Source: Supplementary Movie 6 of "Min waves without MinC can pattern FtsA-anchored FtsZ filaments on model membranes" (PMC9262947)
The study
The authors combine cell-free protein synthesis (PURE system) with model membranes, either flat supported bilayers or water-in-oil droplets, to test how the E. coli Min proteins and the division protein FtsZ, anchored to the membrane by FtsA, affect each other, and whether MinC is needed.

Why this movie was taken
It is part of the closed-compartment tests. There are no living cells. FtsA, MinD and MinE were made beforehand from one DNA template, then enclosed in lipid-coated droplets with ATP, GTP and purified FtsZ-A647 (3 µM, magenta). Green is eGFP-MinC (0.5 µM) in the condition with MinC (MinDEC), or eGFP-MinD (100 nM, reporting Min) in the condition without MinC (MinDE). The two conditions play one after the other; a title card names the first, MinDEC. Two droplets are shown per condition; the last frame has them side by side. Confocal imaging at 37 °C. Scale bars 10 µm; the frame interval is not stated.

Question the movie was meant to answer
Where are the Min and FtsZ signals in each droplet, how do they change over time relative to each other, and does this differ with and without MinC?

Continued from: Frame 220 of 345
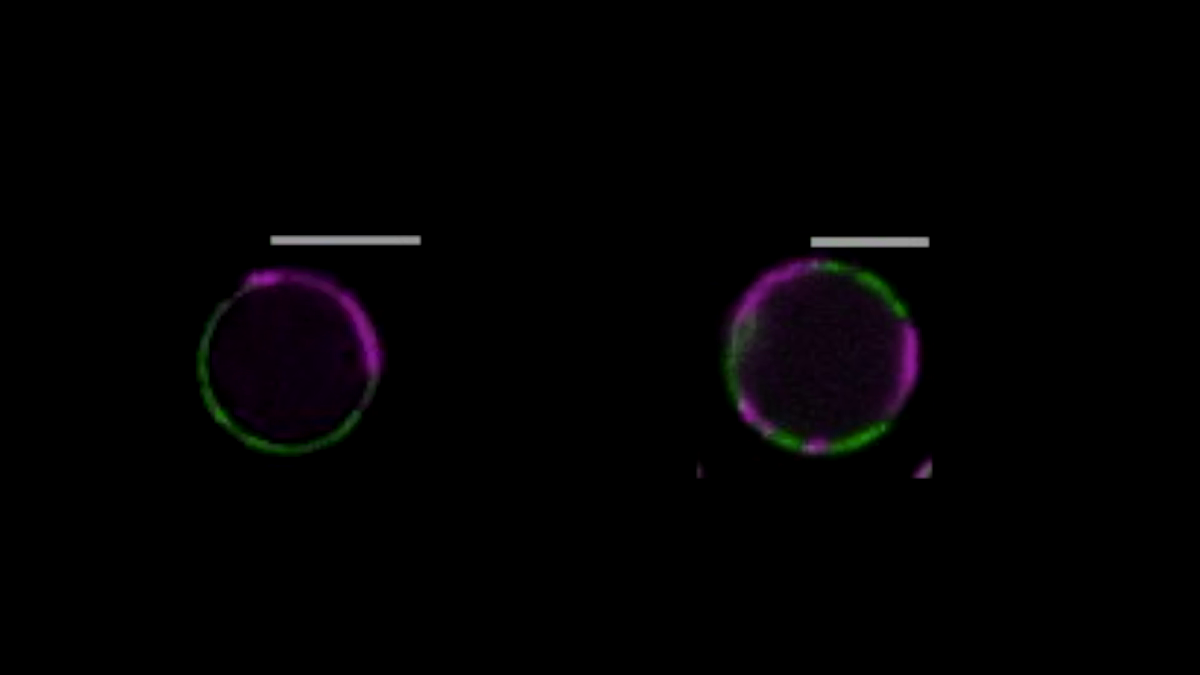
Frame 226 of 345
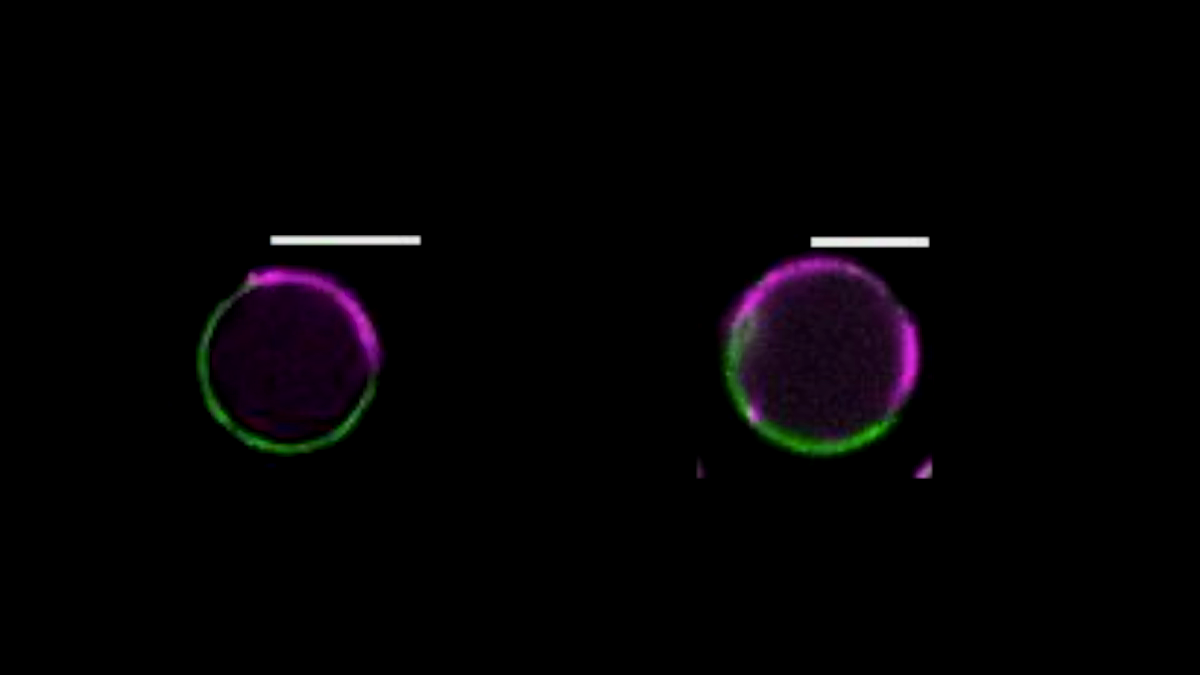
Without MinC, MinDE gives up one stretch of membrane in the larger droplet and takes another, and FtsZ responds in both places. eGFP-MinD leaves the upper right, first from the top and then down the rim until the domain is lost, probably by MinE-stimulated release. FtsZ-A647 extends in behind it, weakly at first, so FtsA-FtsZ appears to rebind with a short delay, as under MinDEC. The overlap at the top therefore now looks more like FtsZ moving into a failing Min domain than Min invading.

At the bottom, the two MinD domains merge as the FtsZ patch between them narrows and vanishes, and the lower-left patch shrinks. MinDE thus appears sufficient to remove FtsZ, judging from this one droplet. Loss in place favours detachment over sliding along the rim, though movement out of the optical section remains possible.

The 12 µm droplet still follows its MinDEC twin step for step and so cannot show what happens without MinC.

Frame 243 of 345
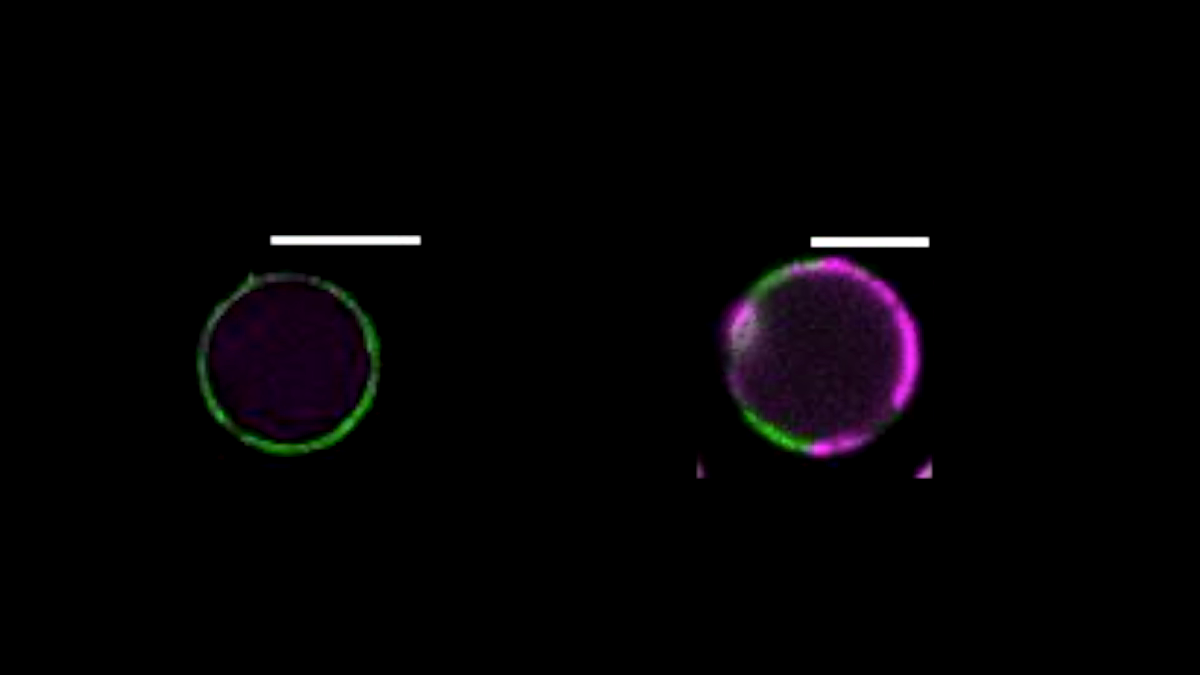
MinDE without MinC rearranges nearly the whole rim of the larger droplet, opening domains inside FtsZ while FtsZ returns inside Min. FtsZ-A647 first becomes continuous across the upper right and right, where MinD had left. The last lower-left FtsZ then disappears, joining the bottom and left MinD domains. eGFP-MinD next thins at the middle of the bottom and FtsZ emerges there; MinD also fades from the lower right and then the left, leaving stretches poor in both proteins. Release by MinE therefore seems again to precede FtsZ rebinding.

Meanwhile weak MinD appears within the upper-left FtsZ arc, strengthens, and extends toward the top as FtsZ fades there. A domain that opens inside FtsZ fits local MinD binding that displaces FtsA-FtsZ, though a wave entering from above or below the section could look similar.

The 12 µm droplet loses almost all its rim FtsZ exactly as its MinDEC twin did, so that loss says nothing about MinC's role.

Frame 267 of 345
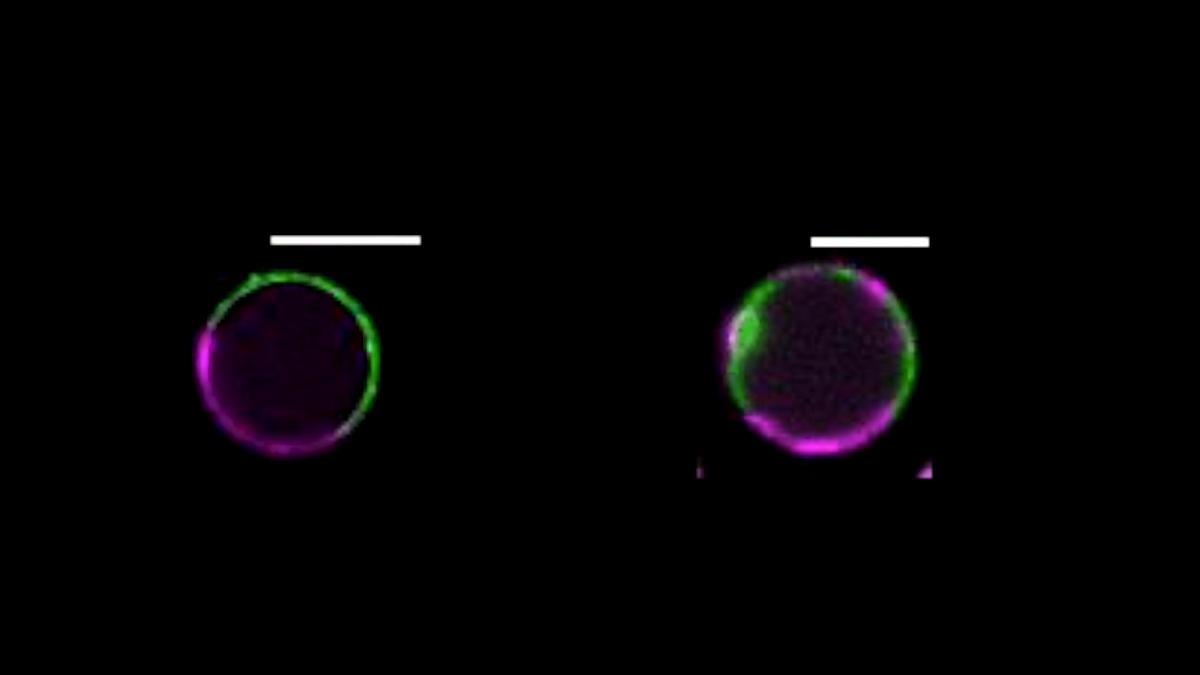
MinDE without MinC now cycles through another redistribution in the larger droplet. MinD starts a new domain inside the continuous, dense FtsZ arc on the right: a small overlap spot appears, loses its FtsZ and widens both ways, with overlap at its upper edge. Invasion from the middle is hard to explain by Min pushing in from the ends, and fits local MinD binding that displaces FtsA-FtsZ, though a wave crossing the section could look similar. The upper-left MinD domain spreads over the top, removing FtsZ, and then clears behind itself, where FtsZ-A647 begins to return weakly. MinD also leaves the lower left and FtsZ fills the bottom.

On the left, FtsZ first extends down the rim and is then replaced by MinD. A MinD-rich body just inside that rim brightens as the FtsZ beside it fades, perhaps an aggregate or internal membrane taking up MinD.

The 12 µm droplet regains FtsZ on the left and bottom as in its MinDEC sequence. That near-loss was reversible, but it remains one recording, not a second case.

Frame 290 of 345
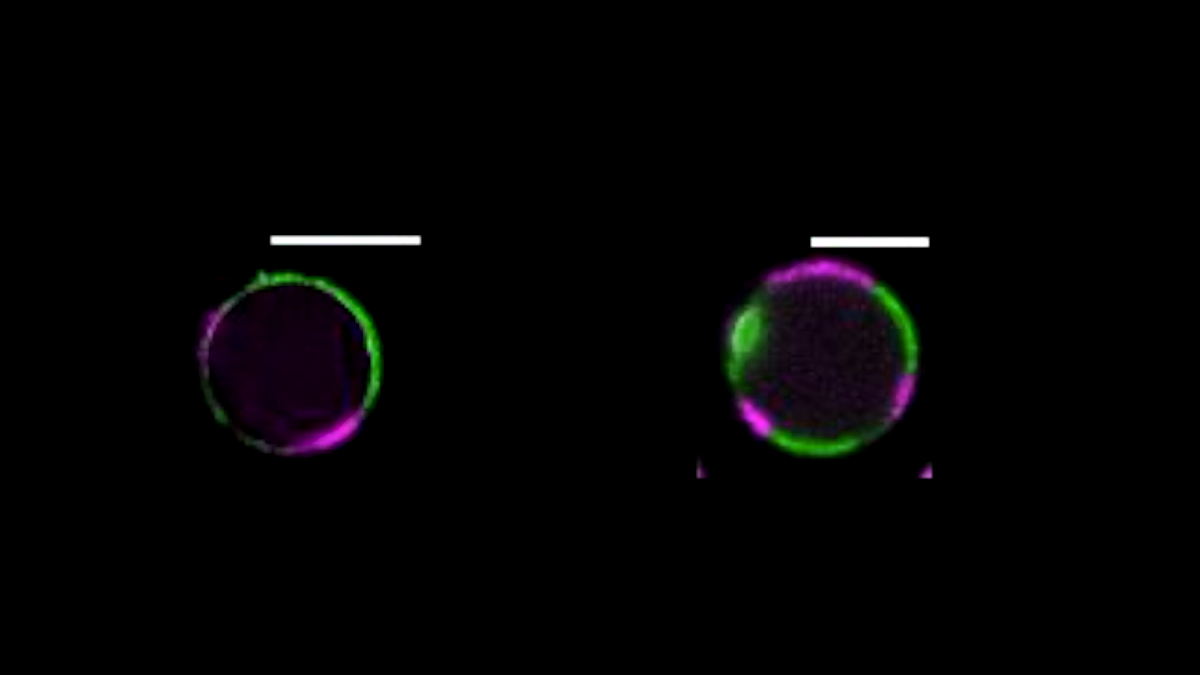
Without MinC, MinDE again breaks up FtsZ from inside its own domain in the larger droplet. eGFP-MinD enters the middle of the bottom FtsZ-A647 arc, overlaps it, and widens as FtsZ disappears. It soon removes the small lower-right remnant and joins the right MinD domain, while a dense lower-left remnant survives. FtsZ meanwhile fills the clearing top and emerges inside the right MinD domain, then extends down as MinD withdraws from the lower right. Loss and gain within domains favour local exchange with the lumen over filaments sliding along the rim, though an out-of-plane wave remains possible.

The MinD-rich body beside the left rim does not cycle. It has more than doubled in brightness since this sequence began and now holds steady, so it is possibly an aggregate or internal membrane that keeps its MinD.

In the 12 µm droplet, a gap opens in the lower-left FtsZ arc and weak Min fills it, as in its MinDEC sequence. This repeats that observation and does not extend it to MinDE alone.

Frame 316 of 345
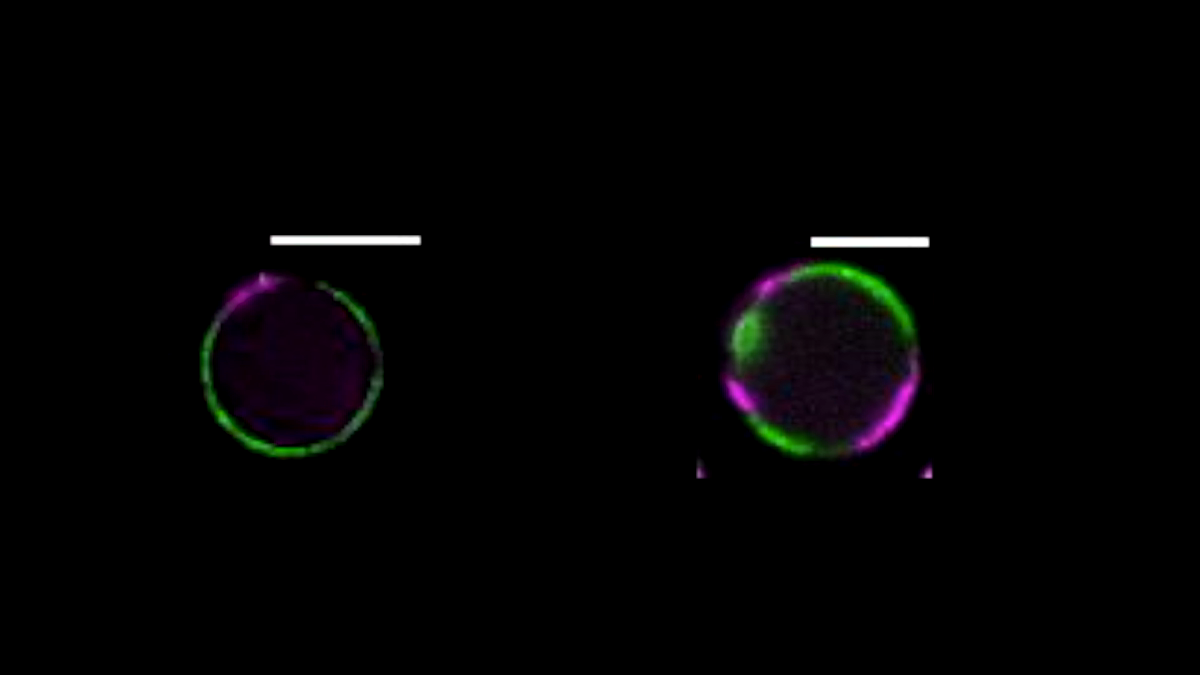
Without MinC, MinDE and FtsZ exchange territory at moving borders in the larger droplet. Two MinD domains move apart around a growing FtsZ arc at the lower right. One advances over the top, cutting back FtsZ there; the other moves along the bottom toward the left, with the lower-left FtsZ-A647 patch shifting ahead of it as MinD leaves the left rim. A single curved wave crossing the section could explain both movements.

The lower-left patch could be pushed, or could lose FtsZ at one end and gain it at the other. In other work on flat membranes, MinDE did not move membrane-anchored FtsZ filaments sideways but changed how much FtsZ was bound (PMC6158289), so loss and gain seem more likely, though FtsA anchors the filaments here.

The 12 µm droplet again loses its lower-right FtsZ while FtsZ returns at the upper left and the top is briefly poor in both proteins. These are the events already seen under MinDEC, so they do not bear on MinC.

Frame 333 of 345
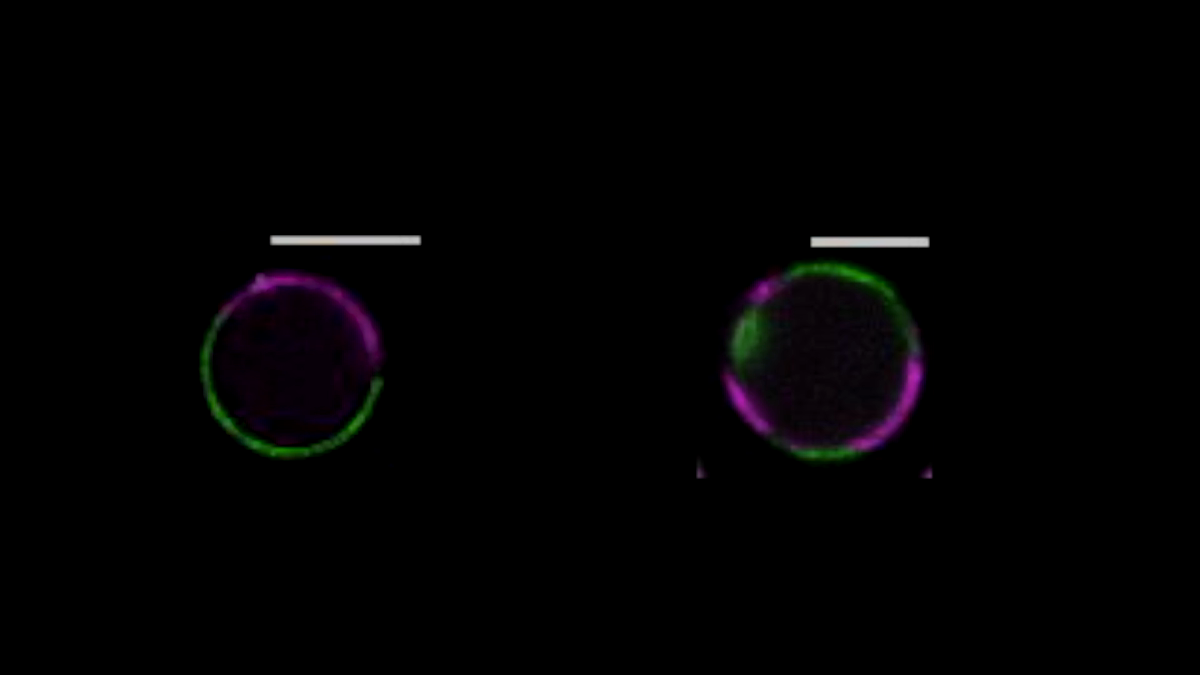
MinDE continues to exchange membrane with FtsZ in the larger droplet without MinC, by what looks like local release and rebinding. FtsZ-A647 fills the bottom as the lower-left MinD domain shrinks. Weak eGFP-MinD then appears within this new FtsZ, clears it and establishes a bottom domain, while FtsZ takes over the lower left. The lower-left FtsZ patch thus grows back toward the bottom, favouring local gain and loss over pushing, though an out-of-plane wave remains possible.

At the upper right, MinD first withdraws from the end nearest the right FtsZ arc, probably through MinE-stimulated release, and a little FtsZ enters the bared stretch. By the end weak MinD is returning there while the rest of that domain thins.

The 12 µm droplet rebuilds FtsZ over the top and right after Min leaves, matching its MinDEC sequence to the end, so it confirms the delay in that one droplet only. The late dimming is the fade-out.

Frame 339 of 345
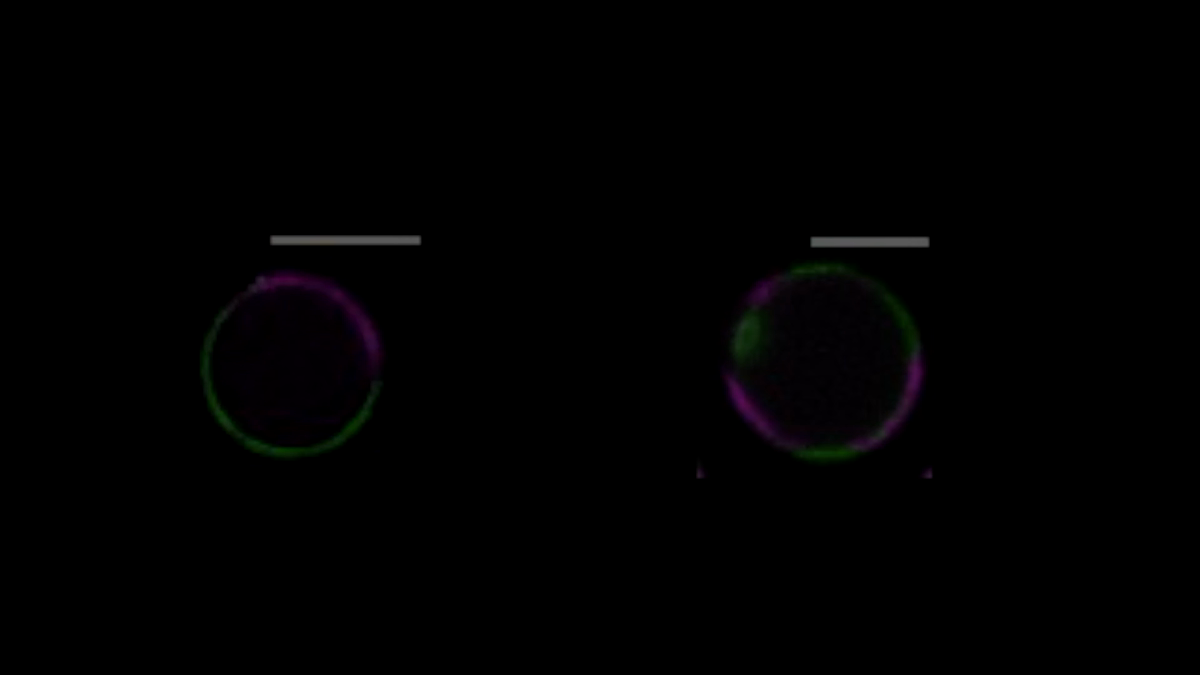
MinDE is still cycling without MinC as the movie fades out, so only changes relative to neighbouring membrane count. In the larger droplet, eGFP-MinD leaves the upper right while it strengthens farther down the right rim, so the domain splits into a shrinking top segment and a growing right-hand one. Where MinD gains, the thin FtsZ-A647 at the end of the right arc fades, so MinD is again taking membrane from FtsZ. Where MinD has thinned, FtsZ has not visibly filled in, consistent with its usual delay.

At the bottom, MinD strengthens and appears weakly within the end of the lower-right FtsZ arc, while the lower-left FtsZ extends into the membrane behind. This paired gain and loss again suggests local displacement and rebinding of FtsA-FtsZ.

The 12 µm droplet shows only the slight border shift that ended its MinDEC sequence. Evidence for what MinDE does alone therefore comes from the 16 µm droplet.

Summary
MinD binds membrane with ATP, and MinE triggers its release; that known cycle drives the pattern here. FtsA tethers FtsZ filaments to the same membrane, and FtsZ occupies what Min leaves free. The frame interval is not stated, so times are frame numbers.

The movie shows three distinct droplets, not four: the 12 µm droplet under MinDE is the same recording as the larger droplet under MinDEC (each frame matches the one 167 frames earlier). Its true condition cannot be told from this movie.

With MinC (frames 49–172), the roughly 8 µm droplet kept a clockwise travelling wave, about 61 movie frames per turn: MinC invaded the dense end of the FtsZ cap while FtsZ refilled behind. In the 12 µm droplet of uncertain condition, Min spread around nearly the whole rim twice (by frames 98 and 141), and FtsZ returned on the opposite side by frame 170, more like an oscillation.

Without MinC (frames 216–339), the 16 µm droplet carried several alternating domains that opened, merged and vanished, with FtsZ lost where MinD arrived. FtsZ loss in place and return elsewhere favour detachment and rebinding from the lumen, probably without much pushing.

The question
Min and FtsZ lie mostly on the droplet membrane in complementary domains with narrow overlap at some borders, and they change in antiphase. This holds with MinC in the 8 µm droplet (frames 49, 98, 141, 170) and without it in the 16 µm droplet (216, 226, 267, 290, 333). MinC therefore does not seem to be required for MinDE to reposition FtsA-anchored FtsZ, but here that rests on one droplet. The companion field-of-view movie without MinC supports it, with complementary domains in several droplets, though not clearly in all.

The movie answers location and relative timing clearly for its three droplets. It cannot answer whether MinC changes the behaviour: one droplet is certain for each condition, their sizes differ, the Min reporter changes, and no time scale allows speed comparison. It does not identify the mechanism, because FtsA is unlabelled and one optical section can miss out-of-plane waves.

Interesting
First, Min appears inside FtsZ domains and widens, in the 16 µm MinDE droplet (frames 243, 267, 290) and the 12 µm droplet (141). Local MinD binding could dislodge FtsA-FtsZ without a front arriving from the border. On flat membranes MinDE altered FtsZ filament binding without moving filaments sideways (PMC6158289), which fits, although that FtsZ carried its own anchor. I am moderately sure, as a wave crossing the section could look similar. Fast three-dimensional imaging would decide.

Second, FtsZ refills late and gradually, leaving membrane briefly poor in both proteins (170, 243). FtsZ opposes Min best when it lags by about 4 to 6 movie frames, or two to three acquired images, in all three droplets. Slow filament rebuilding could explain this. The delay is fairly secure; the cause is a guess. Labelled FtsA and photobleaching would test it.

Third, pattern mode varies: a wave at 8 µm, switching at 12 µm, several domains at 16 µm. In closed chambers the Min mode does depend on geometry (PMC5217063), but confidence here is low with one droplet per size and protein content unknown. Many sized droplets with measured protein levels, with and without MinC, would separate these factors.

